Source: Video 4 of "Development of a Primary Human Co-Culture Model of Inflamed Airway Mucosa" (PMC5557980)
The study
The authors grow airway epithelium from primary human airway basal cells (one donor without lung disease) at an air-liquid interface on the underside of a transwell filter with 3 µm pores, add human blood neutrophils, and image the co-culture live.

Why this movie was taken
It is the infection condition. The apical (lower) epithelial surface was exposed to Pseudomonas aeruginosa PAO1 for 1 h and washed; neutrophils were then placed in the basolateral (upper) compartment. Two-dimensional cross-sectional micro-optical coherence tomography (µOCT), imaged from below through a transparent holder bottom about 100 µm from the transwell. It is label-free: grey level is reflected light, with no stain or cell-specific marker. Optical resolution about 2 µm lateral, 1 µm axial. Single panel; printed clock (h:min:s) runs from 00:00:00 to 02:05:04. No scale bar or structure labels are seen in the first and last frames; exact frame interval not stated for this movie.

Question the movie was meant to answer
How do neutrophils behave over about two hours, on either side of the epithelium, after its apical surface has been infected?

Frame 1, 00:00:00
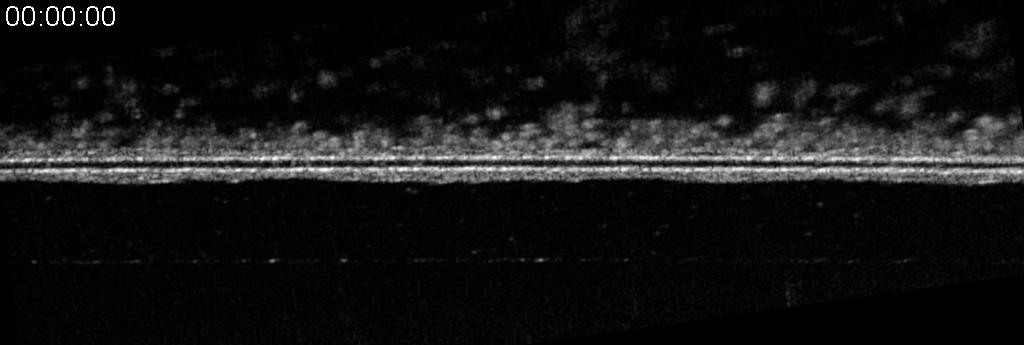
This is a miniature airway wall built upside down: human airway epithelium hangs beneath a porous filter with its apical, lumen-like face downward, while neutrophils occupy the basolateral side above, where tissue and blood supply would lie. The paired bright lines with a dark gap are most likely the two filter faces. The thin grey band beneath them is the epithelium, its lower edge continuous and gently undulating, so the barrier shows no gross break in this section.

Healthy epithelium keeps its junctions sealed. In other work, lung epithelium infected by *Pseudomonas* secretes a lipid attractant, hepoxilin A3, from its apical face; this drives the last step, passage between epithelial cells, which IL-8 gradients hardly affect [PMC5557605]. The experiment asks whether, and how fast, neutrophils make that crossing after PAO1 exposure, and what they do afterward.

At time zero the neutrophils are overwhelmingly basolateral. Many have probably settled into the uneven grey layer on the filter, and others remain as separate scattering bodies above it. The apical fluid holds only small, faint specks, perhaps debris or residual bacteria, and no obvious neutrophil-sized bodies. The broken line below is probably the holder bottom, where cells that cross and detach could settle. One frame cannot show whether migration has begun.

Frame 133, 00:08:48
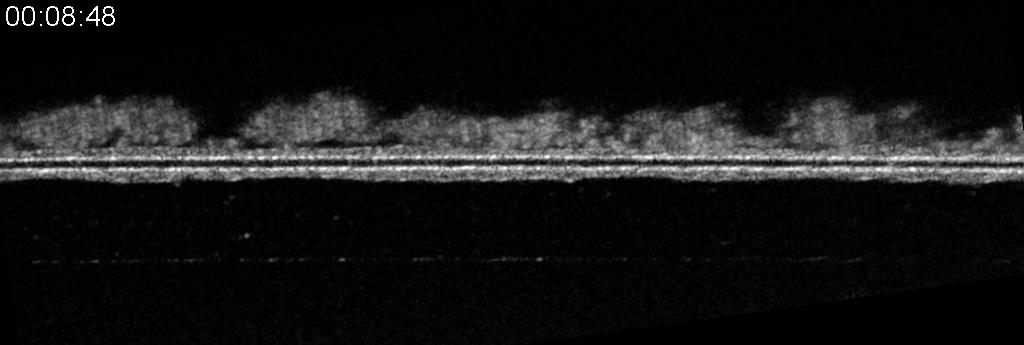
The neutrophils first rain onto the basolateral face, then gather into clusters. Over roughly the first four minutes, the suspended cells vanish from the fluid as the layer on the filter thickens, confirming that this layer is largely neutrophils. Gravity alone could deliver them this fast, so their arrival is not evidence of chemotaxis.

From about four minutes, the layer opens into gaps that widen while steep-sided mounds form between them. Neutrophils are probably crawling together and sticking to one another. In other systems, activated neutrophils relay LTB4 to recruit neighbours into swarms [PMC7372224]; that could operate here, but simple clumping could also contribute. In the paper's fMLP movie, whose caption mentions no infection, similar mounds form on the same schedule, so PAO1 infection is probably not needed for this step. Dark slits beneath some mounds suggest that they are pulling together and partly lifting, while a thin band, perhaps adherent cells or matrix coating, stays on the filter.

The epithelium remains continuous, but at about 7 minutes a faint, rounded knob less than a cell wide appears on its apical edge toward the left. A blebbing or extruding epithelial cell could look like this. No clear transmigration is visible yet, so clustering precedes any obvious crossing in this section.

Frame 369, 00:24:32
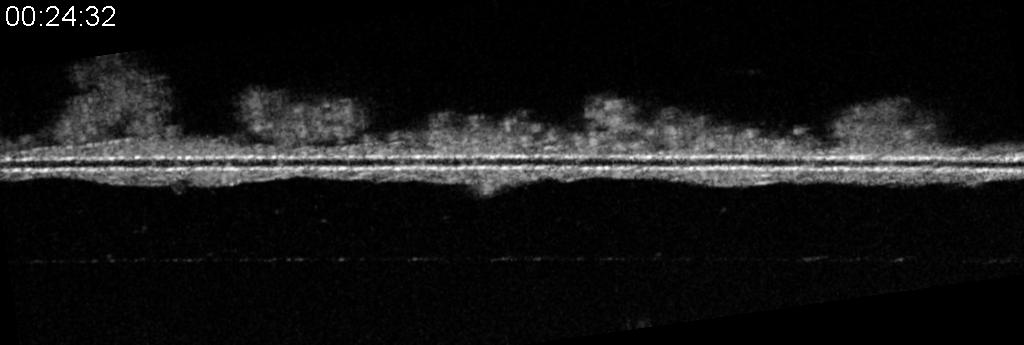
Neutrophils are probably now entering the epithelium, at a few favoured sites rather than evenly. The nearly uniform epithelial band becomes lumpy, thickening gradually in broad stretches. Near the middle, its apical edge starts to bulge at about 20 minutes and becomes a pointed protrusion by 24:32. Cells squeezing through the 3 µm pores and collecting between epithelial cells would explain such fast, local swelling. Brief bright patches bridging the filter's dark gap, commoner since about 8 minutes, could be cells inside pores. Epithelial swelling or cell extrusion could look similar without a neutrophil-specific label. Indeed, the small apical knob toward the left has grown to about a cell's width with a hollow look, like a bleb or extruding cell, and the epithelium beside it is now thickening. The apical fluid still shows no clear neutrophil-sized bodies, so release into the lumen is not evident.

Basolaterally, the clusters keep merging and reshaping, and one rears into a tall column. The dark slits beneath them mostly close, so the earlier lifting was temporary. The central bulge lies under a low, broad mound, while epithelium under some taller mounds stays thin. Cluster size alone therefore does not predict entry; local attractant or weakened junctions may matter more, though a single section misses neighbouring cells.

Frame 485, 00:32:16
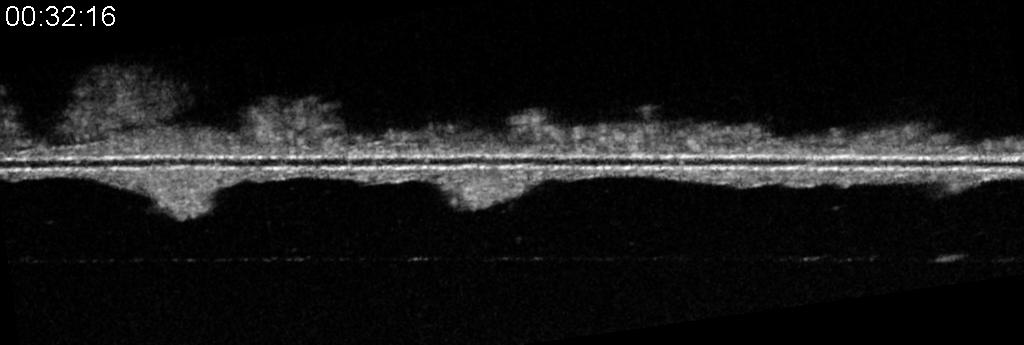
Neutrophil entry is probably accelerating at separate hotspots. A second apical bulge grows where the epithelium had only broadly thickened: it comes to a point by about 28 minutes and by 32:16 is as deep as the central one, or deeper. The central protrusion broadens into a mound, and a small third bump appears at the far right. Such rapid growth, with a grainy texture like the basolateral clusters, favours accumulating neutrophils over swelling of the epithelial cells, though extruding cells may contribute.

Continued growth at these sites fits reinforcement: the first cells through may loosen junctions or release LTB4, easing the way for followers. Above the filter, the central and right-hand clusters flatten into a lower, continuous layer, while the dense layer above the new bulge thickens. Cells may be spreading toward the pores and feeding the bulges, but this section cannot separate crossing from sideways movement.

The bulges remain attached. One brighter fleck on the holder bottom could be a settled cell, but its release was not seen.

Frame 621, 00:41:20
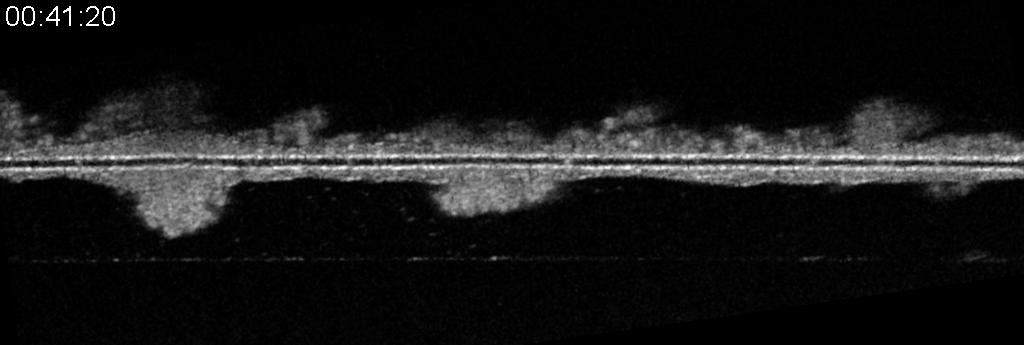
Neutrophils have probably broken through to the lumen at the two main hotspots and are piling up there while still attached. The left bulge deepens most before about 38 minutes and then mainly widens, while the central one spreads sideways under a flattened base. Their margins become jagged, lobed and locally undercut, unlike the smooth epithelium beside them, which suggests clumped neutrophils on the apical surface rather than a swollen, intact epithelial sheet. The far-right bump grows little, so entry remains selective.

Basolaterally, the second cluster shrinks to a small knot and the tall left mound fades and lowers, consistent with cells feeding the crossings. Shadowing by the bulge could dim the left mound, but not the second cluster, which lies beside it. A new mound at the right shows that sideways regrouping continues.

More small specks drift near the bulges, probably debris or bacteria. The holder-bottom fleck fades and returns, so it was weak evidence for a settled cell.

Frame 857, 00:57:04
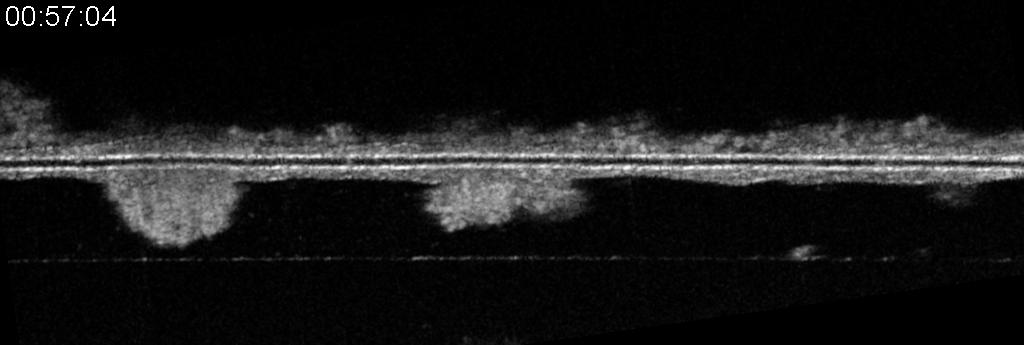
Neutrophils are probably still feeding the two established apical clusters, which now grow mainly outward along the epithelial surface. The left one fills out from a tapered mass into a broad, rounded dome while gaining little depth. Cells arriving behind and cohering with those already there would produce this shape. The central cluster grows faster, deepening slightly and extending an irregular, undercut lobe to its right, so its cells seem to cling to one another beyond their attachment to the epithelium.

Basolaterally, the tall left mound disappears by about 47 minutes. It shrank while the dome below it was gaining most of its bulk, rather than before, as direct transfer would predict, though the dome may shadow what lies above it. Since settling, the basolateral layer has lost more than a third of its cross-section, including over stretches with no cluster below, and the apical side has gained nearly as much area; shadowing alone cannot explain that match. The right mound spreads into a low layer with no large bulge beneath, so some flattening is sideways movement.

A compact body appears on the holder bottom below the left dome at about 54 minutes, and a brighter one farther right by 57:04. These are better candidates for shed neutrophils, but no detachment was seen. Small specks still drift apically in similar numbers.

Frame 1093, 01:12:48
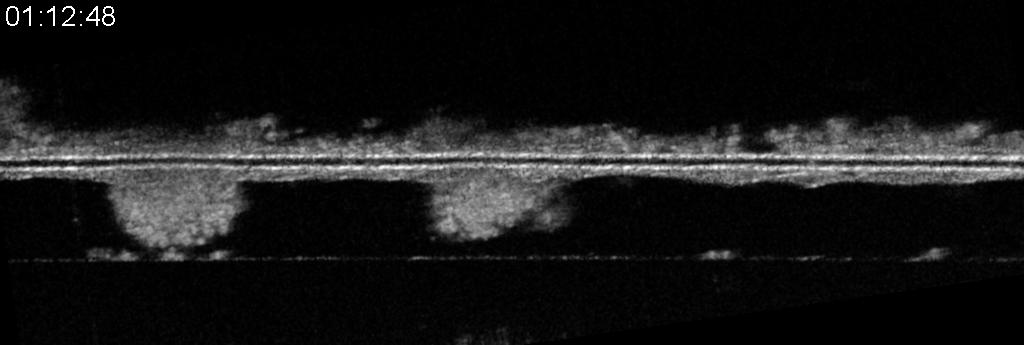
Neutrophils are probably now shedding from the left apical cluster onto the holder and crawling away, while recruitment and loss come closer to balance. The left dome enlarges only slightly, and its rim becomes knobbly, as if individual rounded cells were resolving at its surface. Compact bodies appear on the holder a little way to its left by about 1:07, before any contact, so those probably came from outside the section. At about 1:10 the dome's tip narrows and touches the holder. Several bodies then line up directly beneath it and spread outward to both sides, and by 1:12:48 a thin gap separates them from the dome. Contact followed by outward spread favours hand-off of cells over chance arrival.

The small far-right cluster hangs lower and fainter at about 1:02 and is gone by 1:07, while bodies lie on the holder below. Detachment fits best, though drifting out of the section would look similar.

The central cluster narrows and deepens slightly, leaving a partly separate knob on its right, so it is remodelling more than spreading. Many neutrophils remain basolateral, and the neighbouring epithelium stays continuous, so passage is still focal.

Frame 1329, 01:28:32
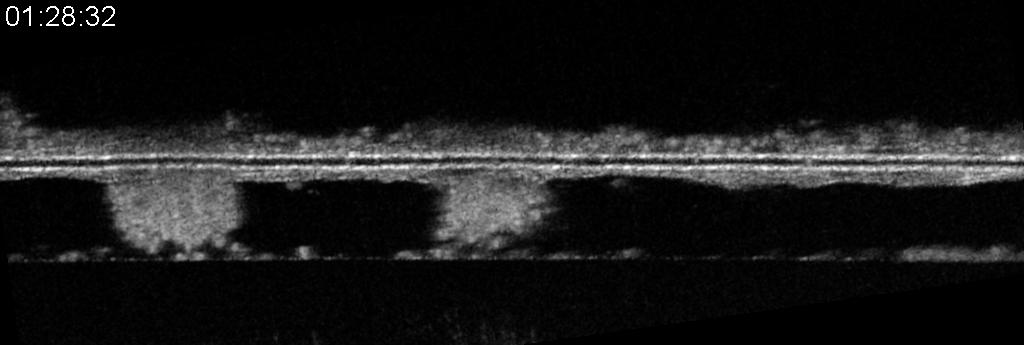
Neutrophils are probably now passing from both apical clusters onto the holder bottom and crawling away from them. The left cluster touches the holder repeatedly, and its rounded underside frays into finger-like knots of cells on that surface. Bodies leaving its base move leftward on its left side and rightward on its right, at roughly half to one cell width per minute, an active crawling pace. This outward fan favours cells shed from the cluster over cells wandering in.

The central cluster sends a narrow strand to the holder by about 1:18, and again at 1:21, and by 1:28:32 a patchy layer has formed beneath its ragged underside. One body that appears near its left edge at about 1:16 travels steadily away toward the left cluster for some 12 minutes. Its right-hand knob fades or merges after about 1:20.

The left cluster keeps its width and the central one narrows only modestly, so arrival and loss may roughly balance. The holder now limits their depth, a constraint an open airway would not impose.

At the far right, holder cells form a broad layer with no cluster above, probably by spreading or arriving from outside the section. Basolateral neutrophils settle into a lower, more even layer, yet many remain uncrossed, and the epithelium between hotspots stays continuous.

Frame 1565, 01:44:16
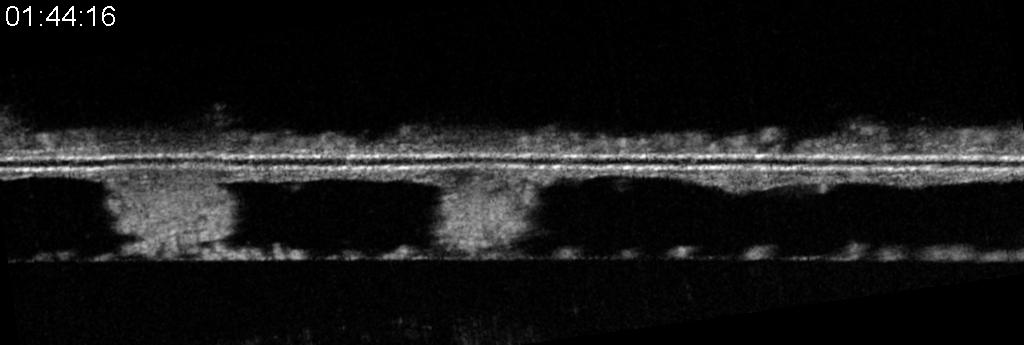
Neutrophils are probably still leaving the central cluster, which shrinks while the holder fills. Its jagged right flank pulls in after about 1:36, and by 1:44:16 it is a narrower column reaching the holder. The patchy layer beneath it at 1:28:32 was not lasting contact: by 1:31 a gap opens under most of it, leaving only its left tip touching, and closes again around 1:38. To its left, some holder cells still drift away from it. To its right, separate bodies multiply but mostly hold their places for ten minutes or more once they appear, so they are settled cells whose source is unclear; the far-right layer also loosens into bodies.

The left cluster stays about as wide, while its base merges with a low layer whose front advances rightward, again suggesting outflow. Loss may now exceed arrival centrally, but tighter cohesion or movement out of the section could also narrow that cluster.

The right-hand epithelium thickens by about a quarter, with a small fleck beneath it after about 1:41, so a minor late site of entry is probably developing. A gap has opened in the basolateral layer directly above since about 1:36. That layer as a whole loses about a tenth of its cross-section, so supply is still being drawn down slowly.

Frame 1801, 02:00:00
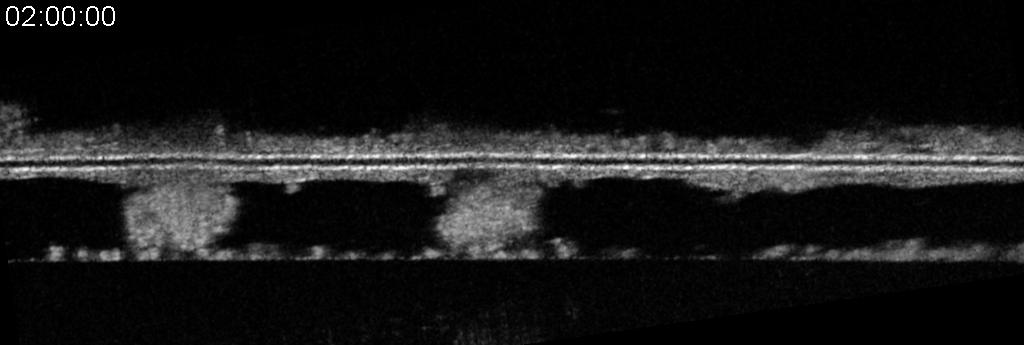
The left apical cluster is probably now losing its hold on the epithelium and tightening, while the central one rounds up without clearly narrowing. The left cluster keeps its width until about 1:52, then its outer flank pulls in, leaving continuous epithelium beside it; by 2:00:00 its attachment is about a fifth narrower. The central cluster rounds up from about 1:52 and its top becomes dimmer, as if cells there were sparser, but its waist stays about as wide. Strong cell-to-cell adhesion, perhaps with released DNA acting as glue, could cause rounding; in other work hepoxilin A3 itself triggers such DNA release from neutrophils [PMC4345265]. Fewer new arrivals would thin the base, as would clusters shifting through the section.

The left cluster separates from the holder cells at about 1:47, and later touches them again through rounded knots, so contact and shedding are probably intermittent. Holder cells keep rearranging, and those right of the central cluster become sparser, so the earlier multiplication there was not steady accumulation.

Small knobs persist beneath the epithelium between the clusters and at the thickened right stretch, perhaps minor late crossings. The basolateral layer remains substantial but has lost about half the cross-section it had after settling, so a large share of the visible supply has probably crossed.

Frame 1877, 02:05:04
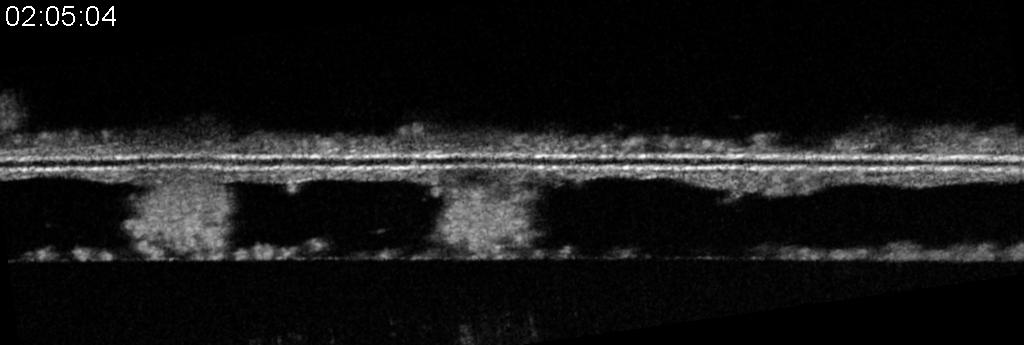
Neutrophil traffic has probably reached a near-balance overall: individual cells keep moving, total apical bulk holds steady, and both large clusters persist at their original crossing sites. The left cluster is still slowly shrinking, however. Its inner flank straightens, its outer flank is undercut near the epithelium to leave a knobbly shoulder, and its attachment is now about a quarter narrower than at 1:52, so it may be detaching gradually. The central cluster stays similar in size, with more ragged margins and a still-dim neck.

Small gaps open and close between the left cluster's underside and the holder cells, while rounded bodies regroup beside it. That fits motile cells attaching, leaving and crawling, though movement through the section looks the same. The small knobs on the epithelium barely grow, so they are weak evidence of continuing entry.

Over two hours, the movie supports focal crossing, apical clustering and partial shedding. The basolateral layer has lost about half its cross-section since settling, with a comparable gain on the apical side. The remaining neutrophils still form small, shifting mounds, and the epithelium between hotspots looks continuous. Without an uninfected, attractant-free control here, the movie alone cannot attribute this to infection.

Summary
This inverted airway wall works as a selective gate: neutrophils must pass the filter pores and then the epithelium to reach the apical, lumen-like side. They settle on the basolateral face within about 4 minutes, probably by gravity, and gather into mounds by 8:48. From about 20 minutes the epithelium bulges locally, and by 32:16 it has two deep apical protrusions. Lobed, undercut margins by 41:20 suggest that neutrophils have broken through and are clumping on the apical surface. In other work, infected epithelium secretes apical hepoxilin A3, which draws neutrophils across, and crossing neutrophils add LTB4 that recruits followers [PMC5557605]; neither is measured here. The clusters fill out by 57:04. The left one touches the holder at about 1:10 and the central one by about 1:18, and cells then fan outward along the holder from beneath them, so shed neutrophils are probably crawling away. To 2:05:04 both clusters persist at their original sites, the left one slowly narrowing at its base. The basolateral layer has lost about half its cross-section, and the epithelium between hotspots looks continuous.

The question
The movie answers much of it. Basolaterally, neutrophils settle, cluster, regroup and flatten into a layer that is roughly halved but still substantial at the end (00:00:00, 32:16, 2:05:04). Apically, large cell masses appear at two main sites, grow, persist and shed cells onto the holder (32:16, 57:04, 1:12:48). Apical area rises about as much as basolateral area falls, and the apical fluid held no obvious neutrophil-sized bodies at the start, so crossing is the best explanation. No single cell is followed through a pore, however, and without labels extruded epithelial cells may contribute. One section cannot count crossings or exclude cells moving in from neighbouring planes. The paper's other movies help with cause. With fMLP as attractant, mounds and focal bulges form on a similar schedule, so infection is probably not needed for that pattern. In infected epithelium pre-treated with a 12-lipoxygenase inhibitor, which should block hepoxilin production, the large apical clusters seen with vehicle hardly form. An uninfected, attractant-free control is not among the movies; in a similar gut model without attractant, migration was negligible [PMC5377939].

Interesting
Crossing is confined to a few lasting hotspots, as in a gut epithelial model [PMC5377939]. At the left one, a hollow, cell-sized knob appeared on the apical edge at about 7 minutes, well before the bulge. A blebbing or extruding cell may have marked a weak spot, early crossers may loosen junctions for followers, or bacteria may cluster there. I am fairly sure of the pattern, unsure of the cause, since one knob may be chance. Volumetric imaging with labelled PAO1, neutrophils and junctions, with or without LTB4-receptor blockade, would test this.

Apical clusters hold together for over an hour, whereas with fMLP they shrink to stalks as cells pile onto the holder. Infection, contact with bacteria or a weaker apical pull may favour adhesion or DNA release; hepoxilin A3 can itself induce such release [PMC4345265]. Blocking β2 integrin in the gut model made clusters cling longer, not less [PMC5377939], so these integrins may help cells let go. I am moderately sure of the contrast, which rests on one movie of each. DNase, β2-integrin blockade and DNA staining could separate these mechanisms.

Apical bulk plateaus after about 1:20 while the basolateral layer still thins slowly and the holder fills. Arrival and shedding therefore probably balance, though attractant may also fade and the holder limits cluster depth. I am moderately sure of the plateau, with lower confidence in its cause. Photoconverting basolateral neutrophils late, adding fresh attractant and using a deeper chamber would distinguish these.

